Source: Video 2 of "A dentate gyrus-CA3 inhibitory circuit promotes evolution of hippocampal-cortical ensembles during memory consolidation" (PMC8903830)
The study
The authors use a lentiviral shRNA against Ablim3 in the dentate gyrus of adult male C57Bl6/J mice, a tool previously characterised as increasing dentate recruitment of parvalbumin inhibitory neurons in CA3 (feed-forward inhibition). They record neuronal activity downstream, in hippocampal CA1 or anterior cingulate cortex (ACC), before, during and after contextual fear conditioning. Controls get a non-target virus (shNT).

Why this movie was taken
It is an example recording from ACC of an shRNA mouse, one of four example videos (ACC or CA1, shNT or shRNA). ACC neurons express GCaMP6f under CaMKII (brighter when calcium rises), imaged with a head-mounted one-photon miniature microscope through an implanted GRIN lens (0.5 mm wide for ACC). Single greyscale panel, described as normalised dF/F, from a 6-min baseline session in a familiar cage, no foot-shock. Acquired at 20 frames/s; the video is downsampled 4x in space and 2x in time. No clock, label or scale bar is visible in the frames supplied; exact playback timing is unsure, and many frames are repeats.

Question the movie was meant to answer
What does calcium activity in the ACC field of view look like during a baseline recording in an shRNA mouse?

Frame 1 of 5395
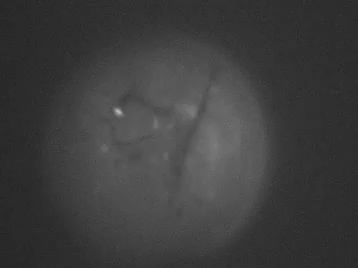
Excitatory neurons of the anterior cingulate cortex, a prefrontal area that helps store and recall contextual fear memories, are being watched in a mouse in a familiar cage before any shock. When a neuron fires, calcium enters through voltage-gated channels and binds GCaMP6f, whose fluorescence rises within tens to hundreds of milliseconds and decays more slowly, so a burst appears as a brief glow of the soma. The shRNA acts far upstream: dentate granule cells with reduced Ablim3 are reported to recruit more parvalbumin inhibition in CA3, which could reach the cingulate only through hippocampal output and intermediate pathways. This session gives the baseline against which learning-related activity can be compared.

At this moment few somata stand out. One compact, soma-like spot beside a curved vessel is much brighter than the rest, with a few fainter spots nearby. Each point is scaled to its own session average, so constant resting GCaMP should cancel, and the spot probably marks recent firing. Steady absorption by blood should cancel too: the large straight vessel and finer curved branches look dark because they exceed their own average less than the GCaMP-filled tissue around them. The strong diffuse glow, greatest beyond the large vessel, probably comes partly from neuropil and out-of-focus cells, which one-photon imaging does not reject.

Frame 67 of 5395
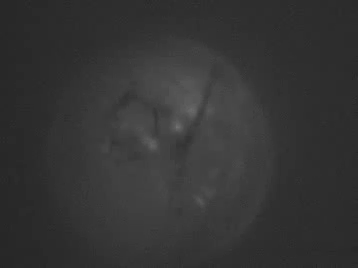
Activity passes among different ACC neurons, with overlapping transients rather than one population-wide flash. The cell beside the curved vessel stays bright, then fades within about four seconds, as a calcium transient should. As it fades, a soma between the curved and large vessels brightens, holds, then dims, while another group appears by the lower curved branch. The vessels keep their positions, so tissue movement does not explain the turnover.

Near the lower end of the large vessel, an elongated signal links two bright spots, probably a soma with a dendrite or neighbouring cells. The link disappears first and one compact spot fades slowly, as expected if thin processes clear calcium faster than somata. If the movie spans the six-minute session, this took roughly four seconds, so the longer glows probably reflect spike bursts.

The diffuse glow loses over 40% of its height above the level outside the lens. Less neuropil activity could do this, but early bleaching or settling illumination could too; frame-by-frame rescaling is unlikely because the area outside the lens barely changes.

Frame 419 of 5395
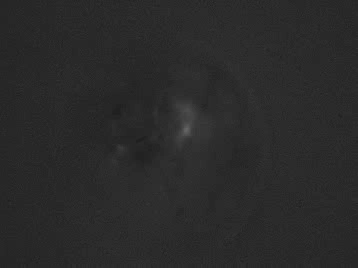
ACC neurons keep trading activity, and some sites fire again. The first bright cell beside the curved vessel returns twice, about 11 and 17 seconds into the session, and the elongated signal near the lower end of the large vessel relights on the same oblique track. Such recurrence fits individual neurons bursting, clearing calcium and being driven again, probably by shifting cortical input. The oblique track crosses the large vessel rather than following it, so a process filled with calcium-bound GCaMP, probably a dendrite, remains the better reading. Several cells around the curved branches then light together before the pattern shrinks to a broad glow between the curved and large vessels, with one compact core; it is probably a cell blurred by scattering, plus active neuropil.

Two thin lines that appear to radiate from a bright soma at the vessel junction are different. They lie on the vertical and horizontal branches and shine for about two seconds before that soma lights, so they are vessels that now look brighter than the tissue, not dendrites.

The field continues its slow dimming and ends close to the level outside the lens. Bleaching or settling illumination may explain this steady part, with neuropil explaining the faster swings; one mouse cannot show an shRNA effect.

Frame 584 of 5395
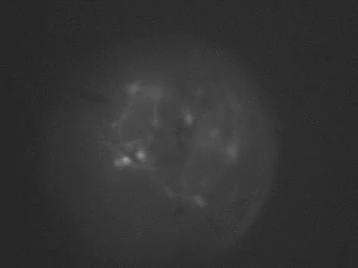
ACC neurons move from sparse firing to a fuller ensemble over roughly 11 seconds, if the movie spans the session. A soma at the vessel junction fires for about three seconds, joined briefly by one just beyond the large vessel and a faint one near that vessel's lower end. After a near-silent moment, a soma beside the upper large vessel flashes. Next a cell between the two vessels brightens, joined by a cluster around the curved branch. After a lull, that cell relights alongside a different set near the curved branch and others beyond the large vessel. Changing partners suggest shifting recurrent and long-range drive, probably shaped by local inhibition, rather than one fixed assembly.

The neuropil glow drops in the lull, then more than triples within about a second as the last group lights, consistent with wider synaptic activity, although blood volume may contribute. A straight vessel branch that was dark now appears as a bright line on the same track, so the line belongs to the vessel and not to a dendrite. Changed blood content or slight brain movement could reverse its contrast.

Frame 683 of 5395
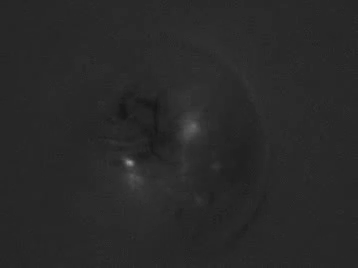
ACC activity moves from one small group of excitatory neurons to another over about 6.6 seconds, if the movie spans the session. Two neighbouring somata at the lower edge of the branching vessels fade first, while cells on the far side of the vessels light and recruit others. One of these stays bright for several seconds, probably through repeated spiking. As it dims, two adjacent somata lower down peak slightly apart, so closely packed neurons keep partly separate timing. A soma at or beside the site of the first pair then fires most strongly, without a population-wide flash, and is declining now as a glow appears just below it. The broad glow between vessels lies slightly below the earlier long-lasting cell, so it is probably a different, deeper neuron.

The straight vessel branch turns from bright to dark, back to bright, then dark again, with reversals within one or two seconds. Such speed does not rule out blood: arterioles in awake mouse somatosensory cortex begin dilating about 0.6 s after locomotion starts [PMC7556878]. The lens edge also doubles briefly midway, a sign of slight movement, so both remain possible.

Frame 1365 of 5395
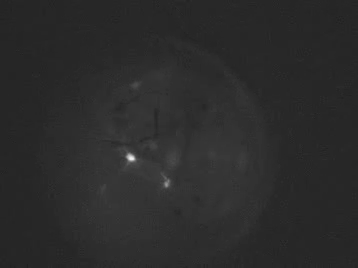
ACC excitatory neurons keep passing activity between small, changing groups over about 45 seconds, if the movie spans the session. Two somata beside the branching vessels are active first. A wider group then lights on their far side, including two lower cells with parallel streaks leading into them. Next the whole field darkens, and one soma below the branches fires for about seven seconds while neuropil stays low. The glow then rises within about 0.6 s, and the branching vessels turn strongly dark for about two seconds shortly afterwards. That order fits blood content rising after neuropil drive, although movement could contribute.

A pair next to the vessel follows, then a soma just below the horizontal branch. It fires, fades, is replaced briefly by a neighbour, and then fires again more strongly. Now it shows short, fine processes, and a second active cell lower down has one too. They leave the somata away from the dark vessels, so they are probably proximal dendrites filled with calcium-bound GCaMP.

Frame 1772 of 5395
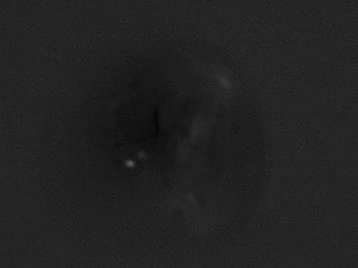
ACC excitatory neurons keep turning over during about 27 seconds, if the movie spans the session, and one pairing appears twice. The two strongly firing somata and their fine processes fade within about five seconds, as calcium is pumped out and GCaMP unbinds. Two cells between the straight vertical branch and the large vessel then light together, go quiet, and relight more weakly about 12 seconds later with other partners, this time overlapping rather than starting together. They may share input, but two overlaps could be coincidence.

Between these episodes, a broad glow with radiating streaks flares below the vessels and weakens. It probably combines a deep, scattered neuron with active neuropil. Later, tissue around the vessel junction brightens broadly for less than about a second together with several somata, the widest event here. The tissue then dims, as it had earlier, while compact somata stay visible; quieter neuropil or blood volume could explain this. The brightest soma now lies slightly below the earlier strong burster relative to the vessels, so it is probably a neighbour, with a fainter cell beside it.

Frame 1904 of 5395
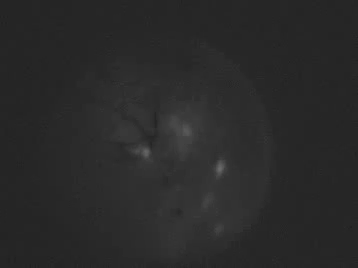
ACC excitatory neurons shift from one dominant burster to a wider ensemble over about 9 seconds, if the movie spans the session. The bright soma below the vessels fades over about two seconds while a neighbour with short processes flashes. The strongest signal then comes from just above the fading soma, at the site of the burster that dominated about 30 seconds earlier. Two tightly packed neurons have therefore taken turns, and the earlier burster has probably fired a fresh spike burst. It stays bright for over a second, then fades within about three.

Activity next appears in a cell beside the straight vessel, then in a soma between the vessels with a broad halo, probably from scattering and nearby neuropil. As this soma dims, cells near the vessel junction and several on the far side are active. The junction cell could be the earlier neighbour or one beside it.

The diffuse glow was low during the solitary burst and rises with the ensemble, making the branches stand out dark. That fits broader synaptic drive to the neuropil.

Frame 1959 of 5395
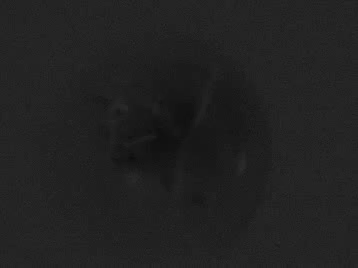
The ACC ensemble breaks up into a brief relay between neighbours and then a lull, over about 3.7 seconds if the movie spans the session. The cell by the vessel junction and those beyond the large vessel fade first, while the haloed group between the vessels flares. A more compact soma, probably shallower because it is less blurred, peaks next to it, followed by cells near both ends of the large vessel. As these dim, another far-side neuron brightens. It lies farther out than the earlier one while the vessels hold their places, so it is a different cell. It now decays without obvious successors.

The tissue falls darker than the area outside the lens, so its fluorescence is below its own session average, probably from quieter neuropil, although blood volume could contribute. The large vessel and a branch now look bright, perhaps because vessels lose less signal than GCaMP-filled neuropil, or because they hold less blood than usual.

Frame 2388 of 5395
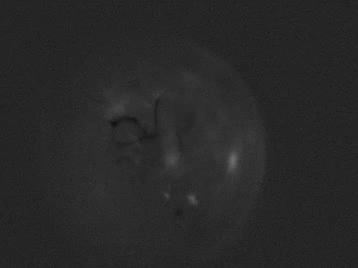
ACC excitatory neurons come out of the lull by recruiting separate small groups, then the whole tissue brightens, over about 29 seconds if the movie spans the session. The quiet first deepens for about seven seconds, with few somata active, although one near the lower end of the large vessel fires repeatedly. A cell beyond that vessel's upper end then lights, followed by two strong, compact somata. Activity moves to cells around the curved branches and an elongated one beside the large vessel, then to a strong soma below the horizontal branch, then to three somata between the vessels. The strongest is now a far-side cell, slightly nearer the vessels than the one that decayed into the lull, so probably its neighbour.

The diffuse glow now exceeds that outside the lens, probably because neuropil is more active, although blood volume could contribute. A short vertical branch that looked bright in the dim tissue is now dark on the same track. This fits vessels changing less than the surrounding GCaMP signal, or holding more blood as activity rises; slight movement remains possible.

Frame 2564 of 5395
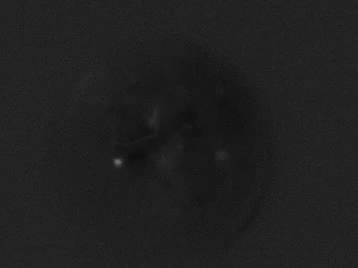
ACC excitatory neurons fall back from a wide ensemble to one strong burster over about 12 seconds, if the movie spans the session. The bright far-side cell dims and is almost gone within four seconds, while a soma at the vessel junction lights briefly, followed by one near the lower end of the large vessel. The site between the vessels glows again, nearly everything falls silent, and a compact soma between the vessels flashes. A broader glow then flares there with a second patch above it. Its blurred spread suggests deeper neurons and active neuropil sharing input. That glow collapses within two seconds as a compact soma below the curved branches fires strongly. Its sharp outline suggests a shallower cell, and its rise against falling neuropil argues against a field-wide brightness change.

The vertical branch looks bright when the tissue is dim, dark during the flare, and bright again now, but the horizontal branch stays bright through the flare. Surrounding GCaMP signal therefore cannot set the contrast of both vessels alone; blood content in each branch, or slight movement, probably contributes.

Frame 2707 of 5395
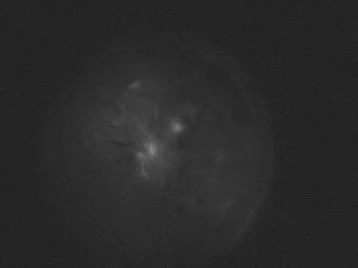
ACC excitatory neurons move from a solitary burster to a strong local ensemble over about 9.5 seconds, if the movie spans the session. The compact soma below the curved branches stays clearly bright for about four more seconds, longer than one brief transient should last, so it probably keeps spiking before calcium clears. Meanwhile a soma between the vessels lights and weakens, overlapping briefly with a faint cell under the horizontal branch. Activity passes to a far-side cell and one well below the vessels. Long processes then flare from the faded burster's site and vanish within about 1.6 seconds. They run away from the known vessel tracks, so they are probably dendrites of that neuron or an overlapping deeper one.

After a cell near the upper end of the large vessel flashes, the two earlier sites fire together far more strongly, suggesting shared input, although chance remains possible. Short processes surround the one under the branch. Diffuse glow rises too, probably from active neuropil. The horizontal branch turns dark while the vertical one stays bright, so the two vessels are not simply mirroring the tissue.

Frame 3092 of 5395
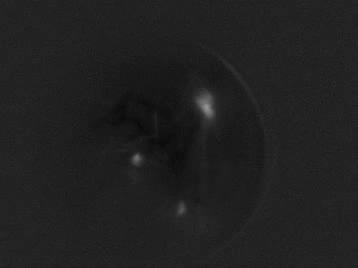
ACC excitatory neurons run through several small ensembles over about 26 seconds, if the movie spans the session, with one site bursting three times. The paired strong sites fade within about four seconds, leaving two neighbouring somata at the curved branches. The branching vessels then turn strongly dark together for about five seconds, outlasting the neuropil glow that preceded them. This is probably blood content rising after activity, since arterioles elsewhere in awake mouse cortex dilate within about a second of locomotion [PMC7556878]; a focus shift is also possible.

Diffuse glow next rises mainly beyond the large vessel, so neuropil drive probably varies by region. A site near that vessel's upper end flares. Two adjacent somata at the branches then fire very strongly and fade over about four seconds. The upper site flares again beside them and once more about ten seconds later, each time probably through a fresh spike burst. Its broad body and brighter tip suggest overlapping cells or a soma with a dendrite. In its last burst it is active with a compact soma below the horizontal branch and a third cell near the vessel's lower end, while neuropil darkens.

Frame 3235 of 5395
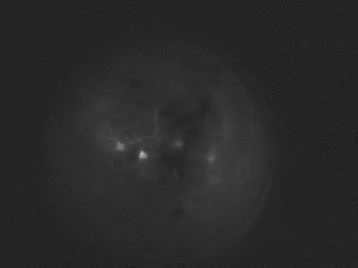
ACC excitatory neurons go from three separate bursters, through a scattered relay, to a new ensemble over about 9.5 seconds, if the movie spans the session. The strong site near the upper end of the large vessel loses most of its signal within two seconds, leaving an elongated remnant. The group near that vessel's lower end disappears and relights in about three seconds, probably through fresh spiking. A blurred cell between the vessels then glows and weakens, before a far-side soma and a brief, compact one beyond the curved branches light.

Diffuse glow next rises, probably from neuropil, as two compact somata light below the horizontal branch. The brighter lies beside the earlier burster, near a neighbour that glowed weakly as that burster faded, so adjacent neurons probably fire at different times.

The loop of fine vessels below the junction darkens for about a second, while the vertical and horizontal branches still look bright in this brighter tissue. Neighbouring vessels therefore change separately, which field-wide contrast reversal cannot explain; local blood content fits better, though slight movement is possible.

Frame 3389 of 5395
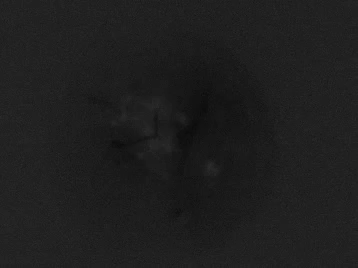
ACC excitatory neurons go from a compact ensemble, through a relay of new partners, to a near-lull over about 10 seconds, if the movie spans the session. Of the two somata below the horizontal branch, one fades within about 3.5 seconds. The signal at the other becomes broader and slightly displaced, so a neighbour may have joined or replaced it. Diffuse glow meanwhile peaks beyond the large vessel, probably from regional neuropil drive, then declines.

As it falls, a soma beside the vertical branch and one just past the large vessel's lower end fire strongly. The latter has a tapering process that follows no known vessel track, probably a dendrite. Both are gone within two seconds, replaced by a soma beside the large vessel, and now by a weak, blurred far-side cell.

The two branches stayed bright until the glow had peaked, turned dark several seconds after it began to rise, and are still dark now that the tissue is dim. This delay fits blood content that follows neuropil activity better than a contrast set only by present tissue brightness.

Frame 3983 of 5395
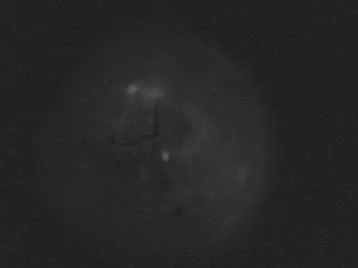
ACC excitatory neurons pass through a deep lull and rebuild an ensemble over about 40 seconds, if the movie spans the session. Early on, the lower cell whose short process was seen before fires repeatedly for about eight seconds, overlapping a broader glow that is probably a deeper neighbour, while far-side cells are active. Activity then narrows mainly to a soma between the vessels. The tissue next drops well below its session average within about 0.6 s and stays low for about 16 seconds, most deeply around the vessels. Somata are few, but one near the lower end of the large vessel keeps firing in separate bouts. Less synaptic drive to neuropil, perhaps with a change in arousal, could explain this; the uneven depth argues against a uniform loss of light, but blood volume or a focus shift remains possible.

The glow recovers as abruptly, with a tight cluster beside the large vessel. This is later replaced by a compact soma below the vessel junction and two sites above the vertical branch, with brighter neuropil beyond the large vessel.

The branches look bright in the lull. The horizontal one darkens at once on recovery, the vertical one about two seconds later, as separate changes in blood content could produce.

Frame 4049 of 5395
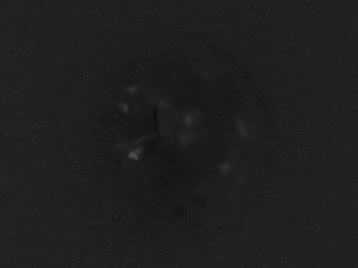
ACC excitatory neurons go from one ensemble through quick partner changes to sparse firing over about 4.4 seconds, if the movie spans the session. The two sites above the vertical branch nearly vanish within a second, suggesting brief bursts, while a cluster below the horizontal branch, a lower soma and far-side cells light. A thin signal then links the compact soma below the junction to a newly bright spot, probably a dendrite or adjacent cells.

After most of these fade, one upper site relights with an elongated far-side signal. The cluster below the horizontal branch follows, and is now strongest as the tissue darkens. Both sites have probably fired again, the latter against falling neuropil signal. A brief streak from the upper site could be a dendrite or a vessel edge, since it meets the end of the horizontal branch.

The horizontal branch is now bright while the vertical one stays dark, so field-wide reversal alone is insufficient; local neuropil or separate changes in each vessel's blood content fit better, with slight movement possible.

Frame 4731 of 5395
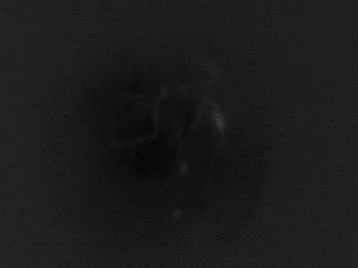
ACC excitatory neurons go from one of their strongest joint bursts into a long lull over about 45 seconds, if the movie spans the session. Within a second, two adjacent somata below the horizontal branch, one between the vessels and one near the large vessel's lower end fire together; the lower of the adjacent pair decays for about four seconds. Activity later concentrates in a haloed soma beside the vertical branch, then in two compact somata, one below the horizontal branch and one beyond the large vessel, as neuropil brightens. The glow then sinks. In dim tissue, the lower cell with the short process fires again over a broader glow, probably a deeper cell, and single somata still burst in turn, one for about five seconds below the curved branches.

The darkest tissue shifts from between the vessels to the far side, then below the junction as an elongated far-side cell lights. Such regional shifts fit changing local neuropil drive, although blood volume or movement could contribute.

Early in this dim period the branching vessels turn strongly dark for about two seconds, the opposite of what dim tissue alone predicts, so blood content probably rose; both branches look bright again now.

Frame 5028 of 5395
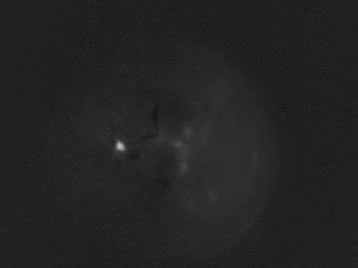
ACC excitatory neurons keep firing through a deep lull before neuropil recovers, over about 20 seconds if the movie spans the session. Activity first shrinks to one weak soma below the horizontal branch. Two lower cells then light with a cell between the vessels; one is the neuron whose short process has appeared before. A soma below the curved branches next fires for about six seconds while the surrounding tissue stays far below its session average. A cell between the vessels nearly disappears and returns about five seconds later, probably through fresh spiking. Low neuropil signal therefore need not mean silent somata.

Diffuse glow then jumps back within about 0.6 s, and climbs again some four seconds later, most strongly beyond the large vessel, while the active set changes: a site above the branches fires, then gives way to a strong burster at the horizontal branch's outer end. A soma near the large vessel's lower end, lit as this interval began, is active again. Wider synaptic drive or arousal probably contributes, although blood volume or focus could too.

The branches turn from bright to dark over the one to three seconds after the jump, a delay that fits blood content following activity.

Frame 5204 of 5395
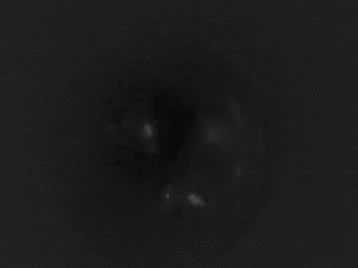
ACC excitatory neurons pass from a fuller ensemble through a relay into another lull over about 12 seconds, if the movie spans the session. The burster at the horizontal branch's outer end loses most of its signal within about two seconds as calcium clears, while two cells above the branches light and neuropil brightens beyond the large vessel. These fade, then a soma beside the vertical branch fires with a far-side cell. Two somata below the horizontal branch replace them.

As neuropil dims, an elongated signal spreads from below the junction to two spots near the large vessel's lower end. The link vanishes within two seconds but both spots remain, on the same oblique track as in the early episodes. Repetition on one track that crosses the vessel favours a fast-clearing process, though neighbouring cells remain possible. The soma site beside the vertical branch is active again after about four quiet seconds, probably through fresh spiking despite weak neuropil drive.

A few seconds after the neuropil peak, the branching vessels darken together while the tissue is already falling below its session average, and the vertical branch stays dark as it dims further. This again fits blood content lagging behind activity better than instantaneous contrast reversal.

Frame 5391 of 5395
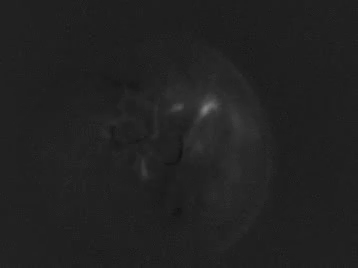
ACC excitatory neurons come out of the lull through two more ensembles, separated by a dimmer relay, over about 12.5 seconds if the movie spans the session. The two spots near the large vessel's lower end fade within two seconds. About two seconds later the oblique streak below the junction lights again with the cell at its end, probably through fresh spiking that fills the same process. Activity then spreads to somata around the branches and a blurred glow between the vessels. Most dim together, leaving a far-side soma that stays active for about four seconds and a brief, compact one below the horizontal branch.

Neuropil now brightens mainly beyond the large vessel as an elongated cell beside it fires strongly, with two weaker partners. Its tail follows the vessel's track, so it may be a vessel edge rather than a dendrite. The fine branching vessels darken briefly as the glow returns; now the horizontal branch is dark while the vertical one stays faintly bright, so the branches again change separately.

Baseline ACC activity thus remains sparse and shifting to the end; without shNT comparison, it shows no shRNA effect.

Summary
Excitatory ACC neurons integrate cortical, thalamic and indirect hippocampal input, and local inhibition generally limits how many fire together. Spikes admit calcium that binds GCaMP6f, so a burst lights the soma quickly and decays over about a second or more. Times here assume the movie spans the 6-minute session. Brightness is relative to each point's own session average.

Throughout, a few somata lit at a time and partners changed within seconds, but the cells were not new each time. Of 44 active sites sampled every 0.6 s, an average of 1.5 exceeded a fixed threshold at once and never more than six, while 40 lit at least three times. The first bright cell faded by about 4 s (frame 67), then returned repeatedly. Strong bursters showed short processes, probably dendrites, at about 91 s (frame 1365). The field dimmed over roughly the first minute, then swung faster. Deep lulls began abruptly near 242 s, ending near 258 s, and ran from about 286 s until an abrupt recovery near 330 s (between frames 4731 and 5028). Single cells still fired in them. Small ensembles were still forming at 360 s (frame 5391).

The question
The movie answers the descriptive question clearly for this one recording, though site counts depend on the threshold. Baseline ACC activity in this shRNA mouse is sparse, asynchronous at most moments and constantly shifting among recurring cells. It includes strong single bursters (frames 1365 and 2564), small ensembles (frames 2707, 3983 and 5391), a strong joint burst near 271 s, and lulls (frames 4731 and 5204). I saw no population-wide somatic flash.

Diffuse changes need caution because blood volume, focus, movement and early bleaching can contribute. Frame-by-frame rescaling is unlikely, since the area outside the lens stayed almost steady.

Whether the shRNA shapes this pattern is not answered: there is no behaviour or conditioning here, and one mouse cannot show a group effect. The shNT example from ACC also shows early dimming and large diffuse swings, so these are not specific to the shRNA.

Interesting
1. Some somata fire for seconds while diffuse glow is low (before frames 1365, 2564 and 5028). More sites were active in bright than in dim periods (1.9 against 1.1), but the link was weak (r about 0.3). Local or selective input may drive these cells. I am moderately sure of the dissociation, less of its cause. Two-photon imaging of somata and neuropil, with pupil or movement tracking, would test it.

2. Fine vessels and the large vessel darken relative to tissue about one to two seconds after diffuse glow rises, more than time-shifted data predict, and sometimes stay dark once tissue has dimmed. This fits blood content following neural activity; awake mouse arterioles in somatosensory cortex start dilating about 0.6 s after locomotion begins [PMC7556878]. My confidence is moderate, since focus shifts are not excluded. A calcium-independent reference fluorophore or labelled plasma would test it.

3. Two pairs that lit together (by frame 1772, and at frame 2707) looked like partners, but neither was correlated across the session beyond time-shifted data. Chance is therefore a sufficient explanation. Traces from CNMF-E, compared before and after conditioning, would find stable assemblies if they exist.

